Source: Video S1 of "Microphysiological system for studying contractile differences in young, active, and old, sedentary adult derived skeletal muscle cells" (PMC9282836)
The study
The authors grow 3D muscle bundles (myobundles) from CD56+ muscle precursor cells taken from thigh biopsies of young, active or old, sedentary men. Cells in a collagen-Matrigel gel condense around two 1 mm PDMS posts in a chip that also has tapered pins along the channel and platinum electrodes. They compare how the bundles behave under electrical pulses.

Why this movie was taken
The text cites it for young, active donor cells (pooled, five men), on day 17 of culture after five days of 30 min daily stimulation. It is most likely the recording made during stimulation (set to 3 V, 2 Hz, 2 ms pulses), but the caption does not state the phase. Transmitted-light, greyscale, single view, no fluorescent marker. The methods give 10 frames per second for 40 s; the printed clock runs from 0 to 56 s. Scale bar 1000 µm.

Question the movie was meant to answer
Does the bundle move, and if so, how much, where and with what rhythm?

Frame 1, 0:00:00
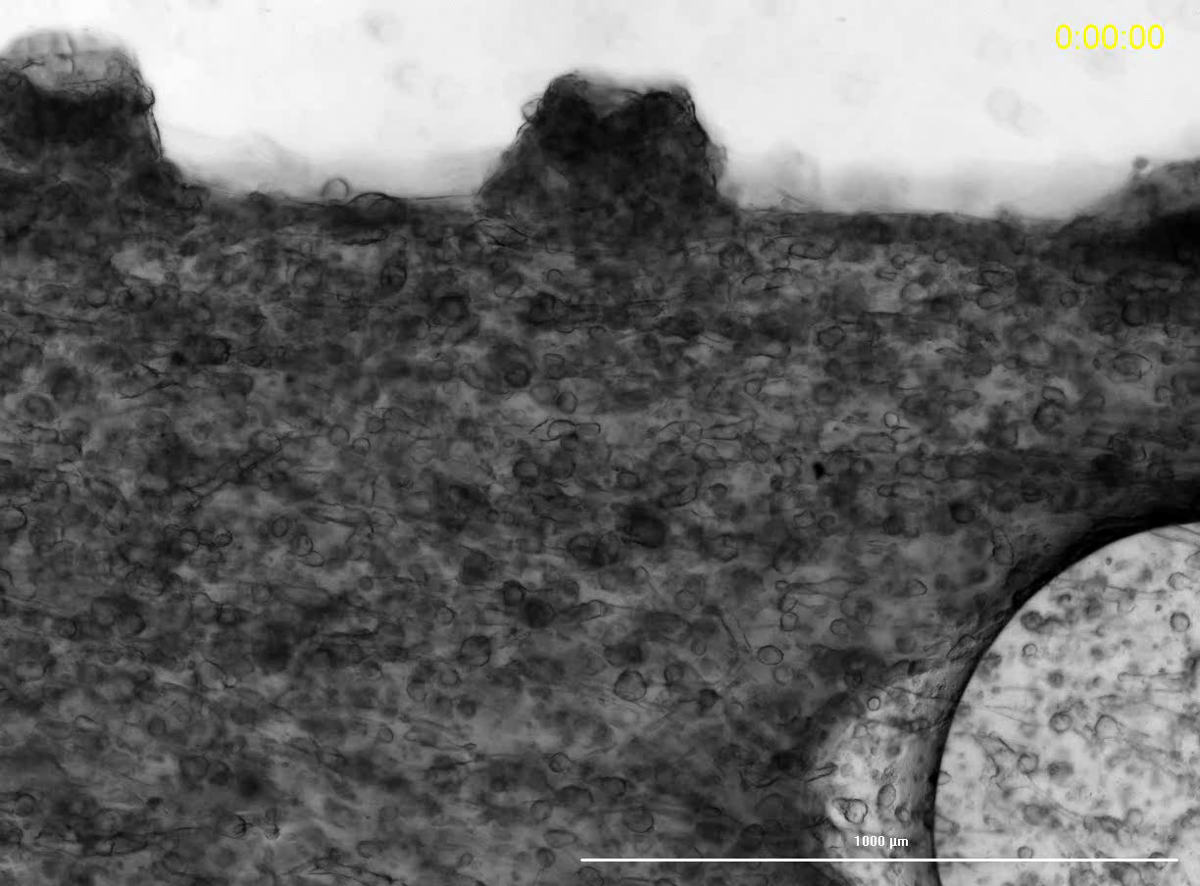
This is a human skeletal muscle bundle, built from precursor cells that should have exited the cell cycle and fused into multinucleated myotubes. The cells have pulled their collagen-Matrigel gel into a dense band that wraps the post and grips the pins: the free edge runs taut between pins, tissue is heaped over each pin, and a thin, paler pocket remains where the band parts around the post. That anchorage lets tension build and guides fibres along the bundle's long axis, and many thin, elongated profiles do lie that way. Among them sit many rounded profiles, some 30-50 µm across, perhaps unfused or rounded-up cells or swollen myotube segments; without markers I can't tell, nor can I see sarcomeres at this scale.

In working muscle, a pulse depolarises the membrane, voltage sensors in the T-tubules open ryanodine receptors, and released calcium lets myosin pull on actin; SERCA then pumps calcium back and the fibre relaxes. At 2 Hz, mature fibres should give separate twitches. The movie tests whether enough myotubes are excitable, coupled and aligned to move the whole tissue. For now it shows a compacted bundle under passive tension; one frame cannot say whether it is at rest or mid-twitch.

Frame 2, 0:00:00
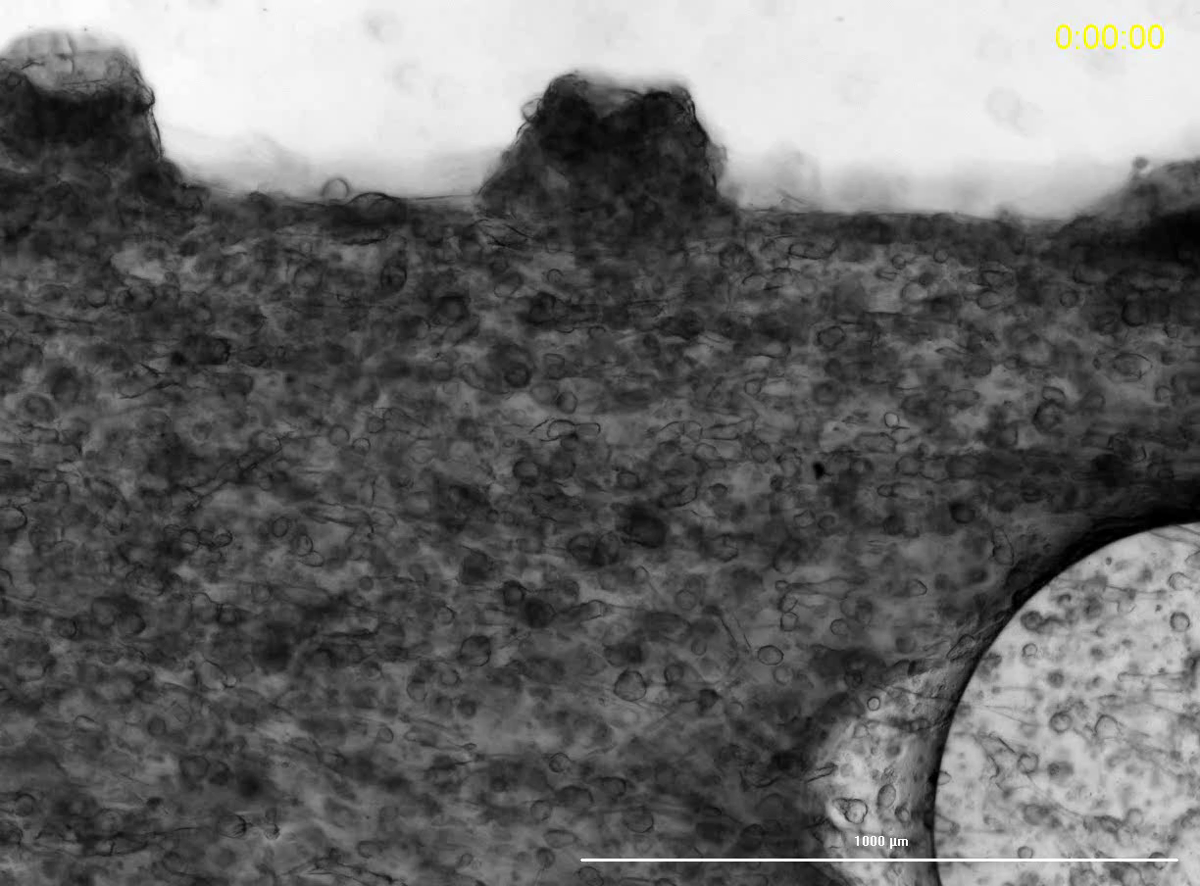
The bundle holds still over this interval. The rounded profiles, the elongated myotube-like profiles, the taut edge between the pins and the tissue against the post all keep their places to within a few micrometres, so no net shortening shows. The steady edge fits a resting band, with passive tension from the compacted matrix and the cells' own non-muscle actomyosin balanced by the pins and post.

This does not yet mean the myotubes are unresponsive. Both frames fall within the same clock second, and at 2 Hz a pulse would come every 500 ms. In other engineered human muscle, a twitch rises and relaxes within a few hundred milliseconds, so both frames could sample the rest between twitches. Equally, pulses may not have begun, or too few fibres may be firing to move the anchored tissue. The frames cannot separate these, but they give a still reference position for judging later movement.

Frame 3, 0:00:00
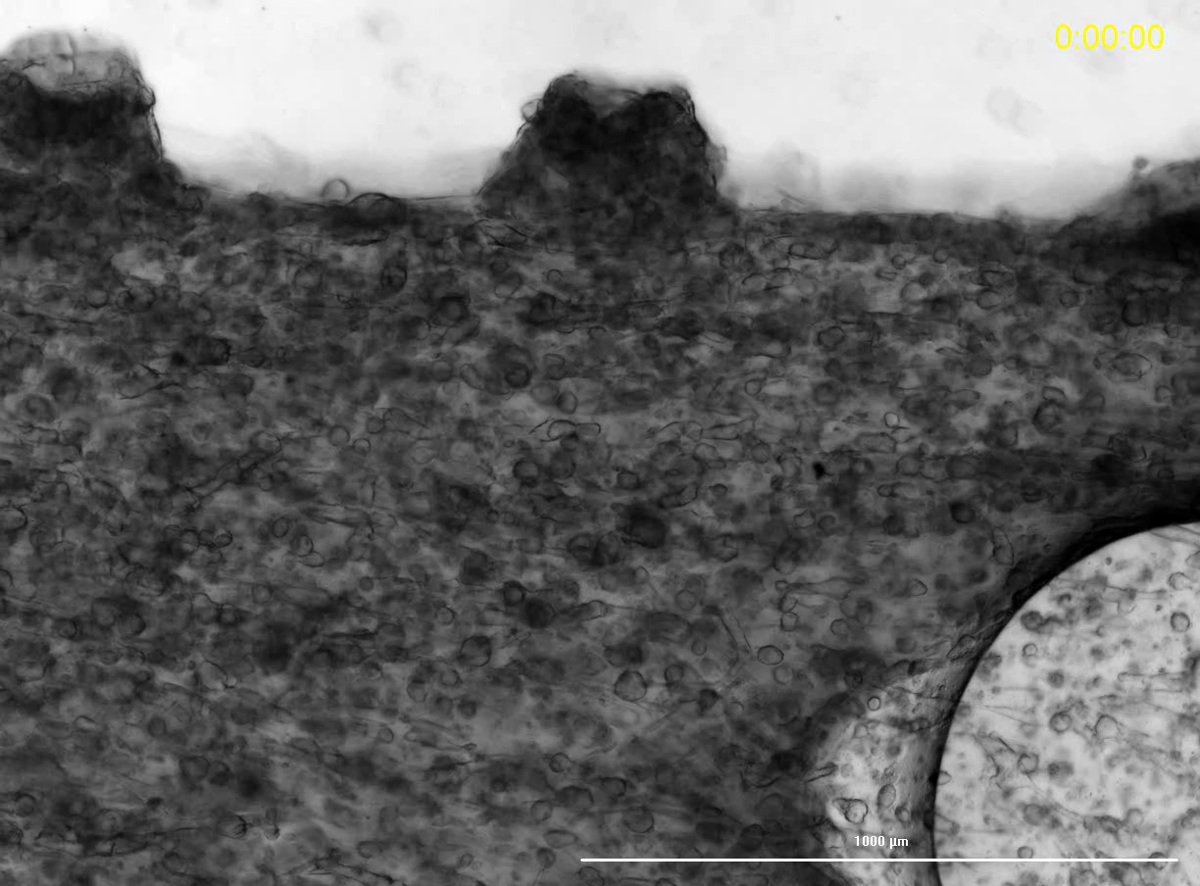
The bundle twitches. On the span between the central pin and the pin farthest from the post, the cell on the free edge and the oval cell beneath it are pulled about 0.8 µm inward. The tissue heaped on the far pin moves about 1 µm toward the post end and 0.9 µm inward. The movement is too small to catch by eye, but it is coherent across hundreds of cells and fades toward the post, which stays still, so a shaking stage cannot explain it.

The last note's rest between pulses therefore becomes the better reading. Myotubes have probably fired, released calcium and pulled through crossbridges on the matrix around them. The central pin's tissue shifts about 0.3 µm the opposite way along the band, so the two heaped pins draw together by a little over 1 µm, roughly 0.1% of the distance between them. So little shortening suits a nearly isometric twitch in which few or weak myotubes pull against matrix, pins and post. One twitch cannot yet show whether a pulse triggered it.

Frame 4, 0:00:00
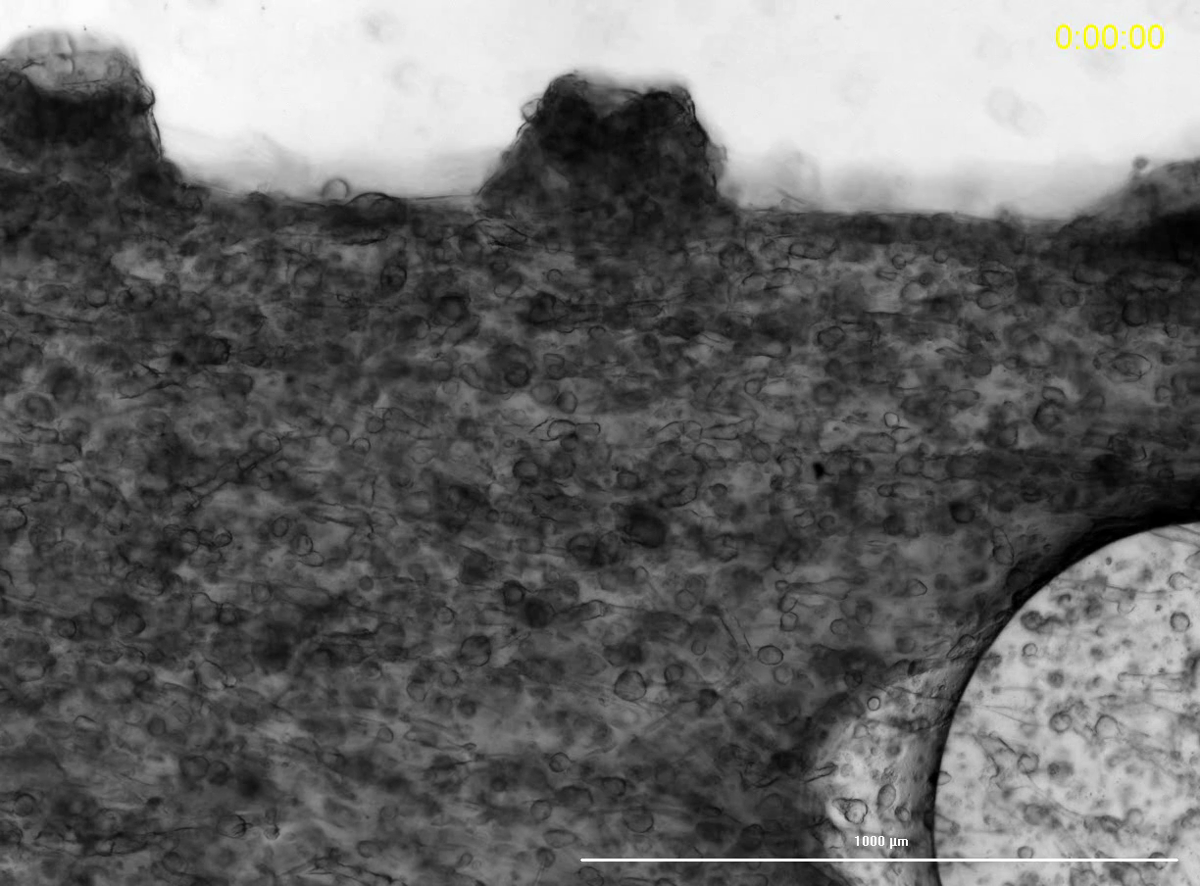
The bundle relaxes. About 0.14 s after the twitch, the tissue on the far pin has given back roughly four-fifths of its movement toward the post. The cell on the free edge, the oval cell below it and the cells deeper in have returned to within about 0.1 µm of their earlier places. The edge's shape on the pin and the spacing between neighbouring cells are restored with them.

Recoil this fast fits calcium being pumped back into the sarcoplasmic reticulum by SERCA, crossbridges letting go, and the stretched matrix and pins drawing the tissue back. The movie shows only the mechanical half of that; no calcium is reported. Return to the same length also separates a twitch from slow non-muscle actomyosin contraction, which would take minutes and would not reverse within one frame. Relaxation is nearly complete well before a 2 Hz pulse would come again, so single twitches should stay separate if stimulation is running.

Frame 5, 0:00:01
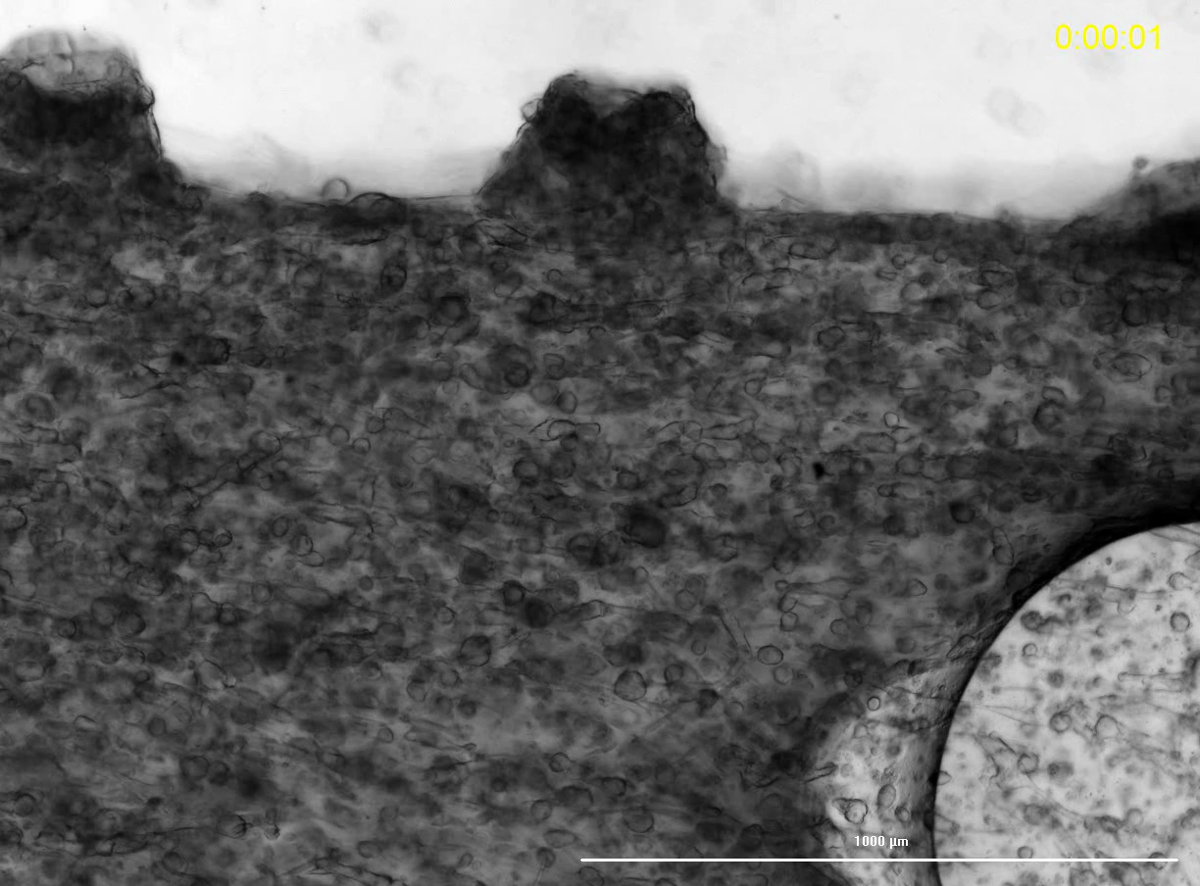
Relaxation is complete as the clock reaches its second second. The far pin's tissue, the free edge and the interior myotube-like profiles are all back within about 0.1 µm of where they lay before the twitch, so passive tension has not been reset by it.

The interior adds to the picture of that twitch. Away from the pins, on the side far from the post, cells deep in the band had moved inward almost as far as those on the edge, while movement in the middle of the band was less than half as large and the post did not move. The pull therefore ran through the tissue and was not just a flick of the heap on one pin. A graded field like this is expected when myotubes shorten in a gel held firmly at the post: displacement adds up with distance from the anchor. It also means small displacement near the post need not mean inactive cells there.

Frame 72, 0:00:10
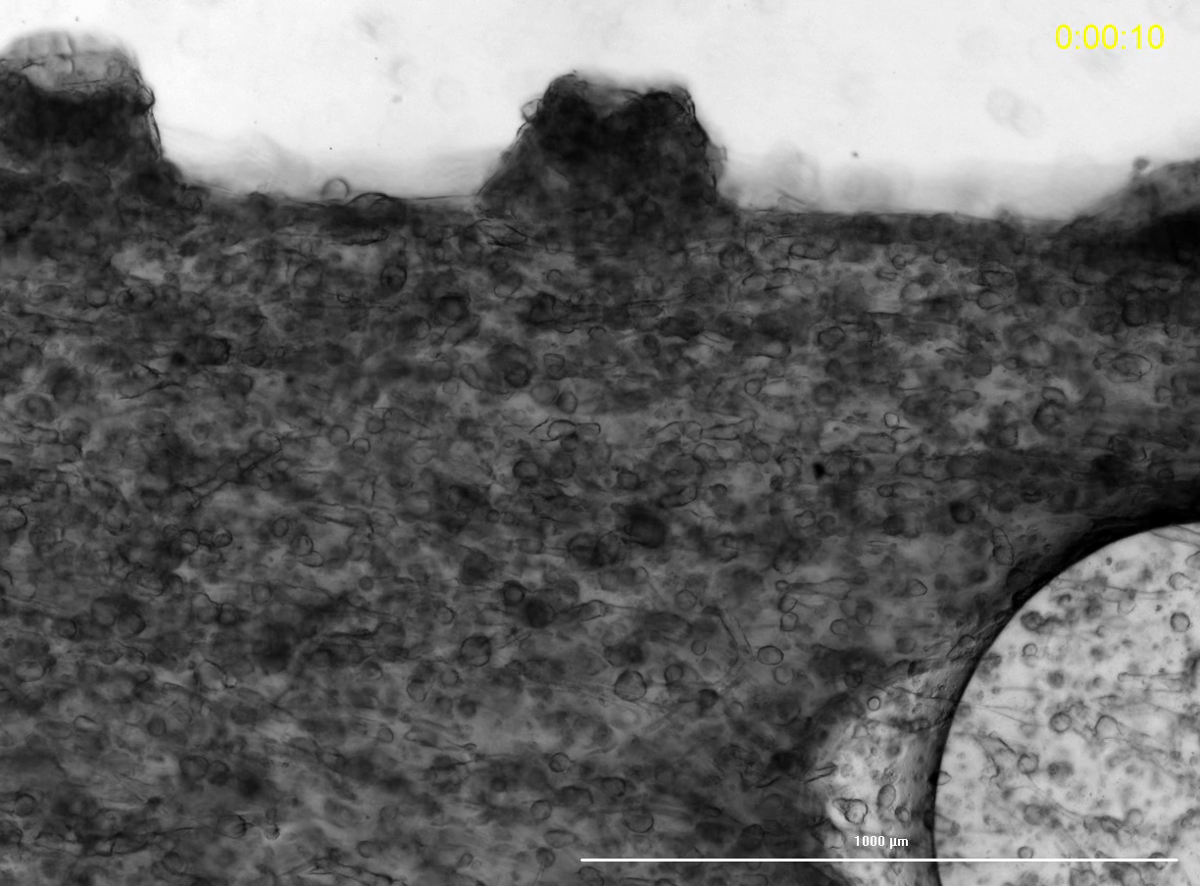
The bundle has settled into a steady beat. Nineteen more twitches follow in the nine or so seconds to this point, two in each second of the clock, each pulling the far pin's tissue about 1 µm toward the post end and the free edge between the pins about 0.7 µm inward. The latest has just peaked and is already relaxing. The rate matches the 2 Hz setting, so the pulses are probably on and driving the myotubes, although human myobundles can also twitch spontaneously (PMC4337710).

Each twitch rises within about one frame interval, 0.14 s, and is largely over some 0.2-0.3 s after its peak, leaving a short rest before the next. The cells return to nearly the same length every time. That fits calcium being cleared between pulses, with neither fusion of twitches nor a lasting contracture. Small, nearly isometric strokes remain the likely form of contraction, because post, pins and matrix take up most of the force.

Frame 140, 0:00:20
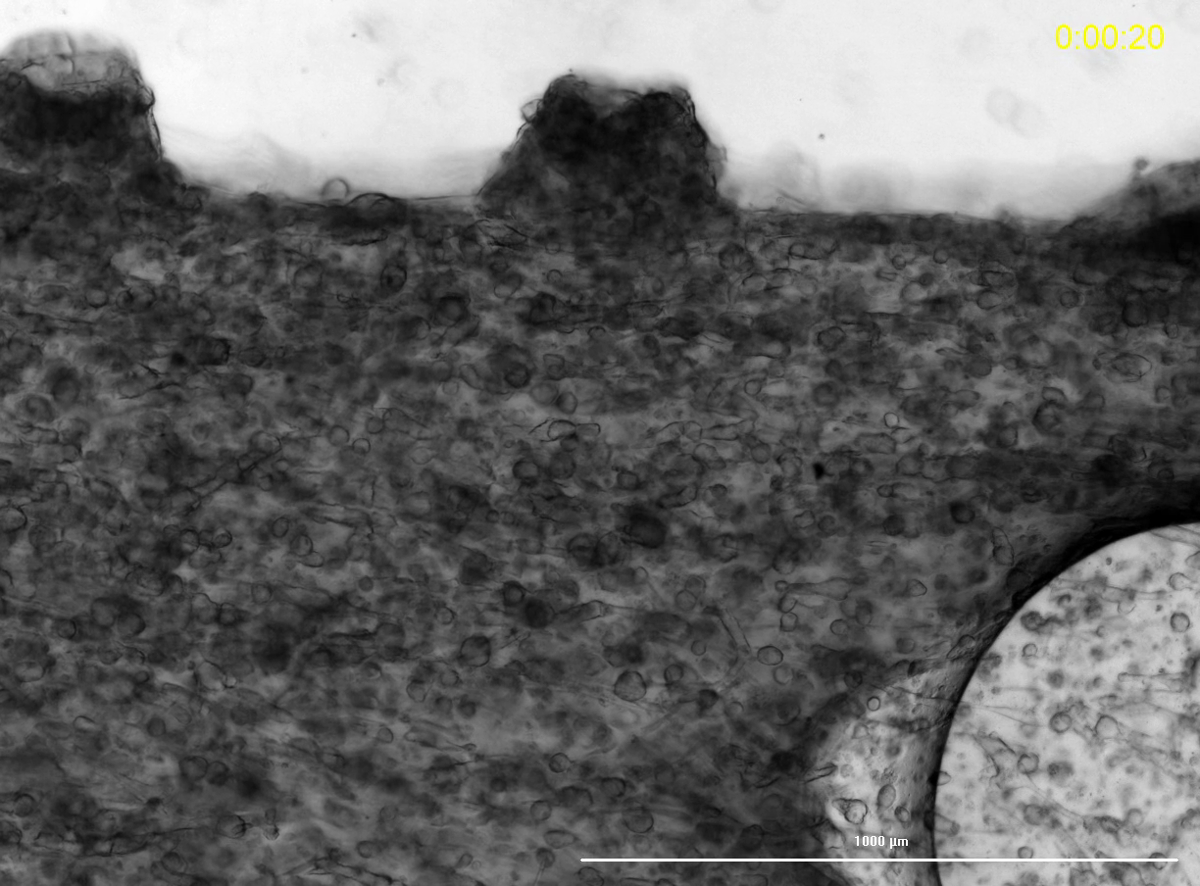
The bundle keeps twitching twice a second, with another 19 twitches in about ten seconds and the latest just past its peak. On the span between the far and central pins, the cell perched on the free edge, the oval cell below it and the tissue under them still swing inward about 0.7 µm and recoil. The oblique myotube-like profile deeper in lies in tissue that follows with a slightly smaller stroke.

After some 39 twitches the response has not grown. In fast mammalian muscle, repeated low-frequency pulses can strengthen twitches as myosin light chains become phosphorylated and crossbridges more calcium-sensitive. Here the inward stroke is unchanged and the stroke along the band at the far pin is about a tenth smaller than in the first ten seconds. Immature myotubes may have little of that light-chain response, or stiff anchorage may hide a small gain in force. The steady inward stroke argues against early fatigue, so the slight lengthwise decline is more likely a small change in how the tissue rests on the pin, though that is a guess.

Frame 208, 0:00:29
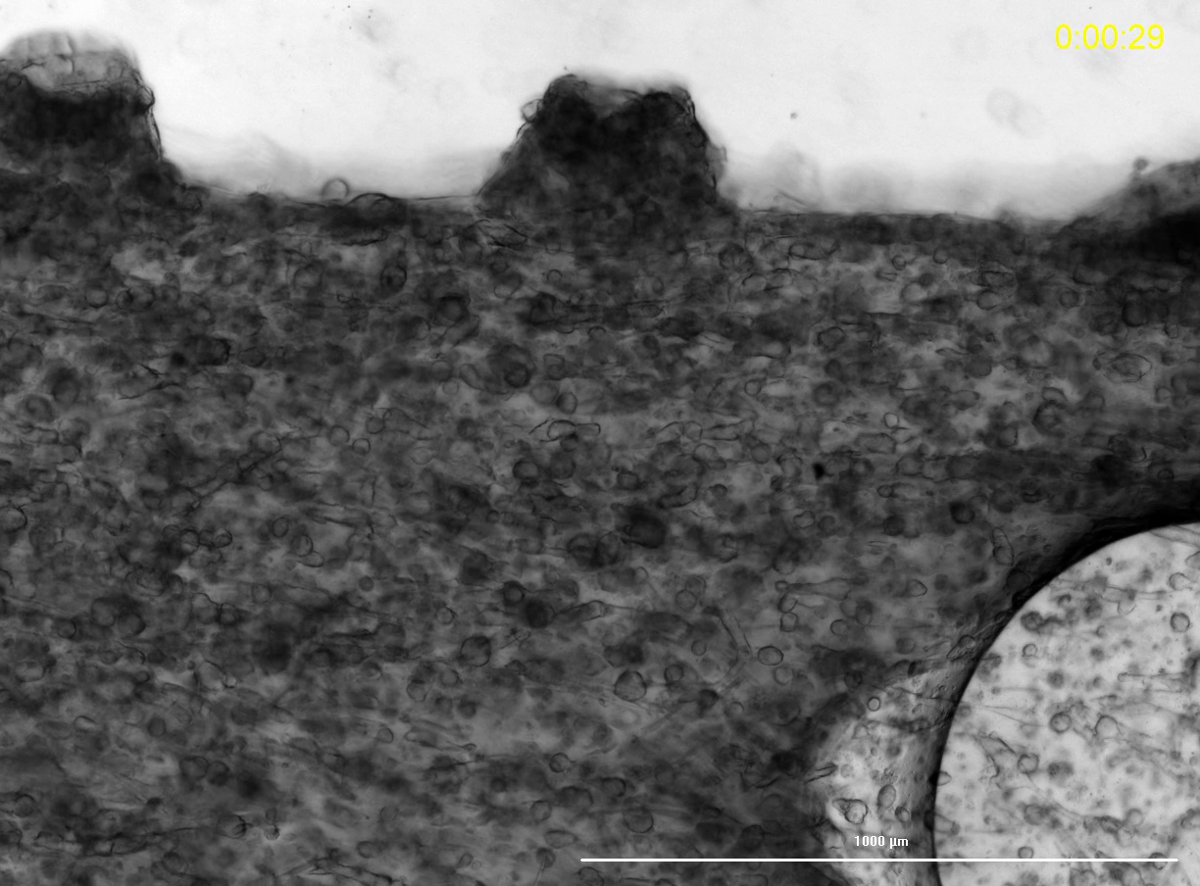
The twitching goes on at two per second, 19 more in this interval, with the same stroke at the far pin and on the far span. Nearer the post the movement takes another direction. Where the band narrows between the pins and the post, cells slide about 0.4 µm lengthwise along the band and back with each twitch, with almost no sideways motion. Myotubes there are squeezed into a strip running past the post, so their pull is probably channelled along it toward tissue beyond the view.

The post itself moves less than 0.1 µm, and a loose particle in the medium drifts smoothly for about 60 µm, so neither the stage nor flow is imposing the beat. Between twitches the tissue stays within a few tenths of a micrometre of its earlier place relative to the post. That argues against a slow rise in tone from calcium left over between pulses, although firm anchorage could hide a small one.

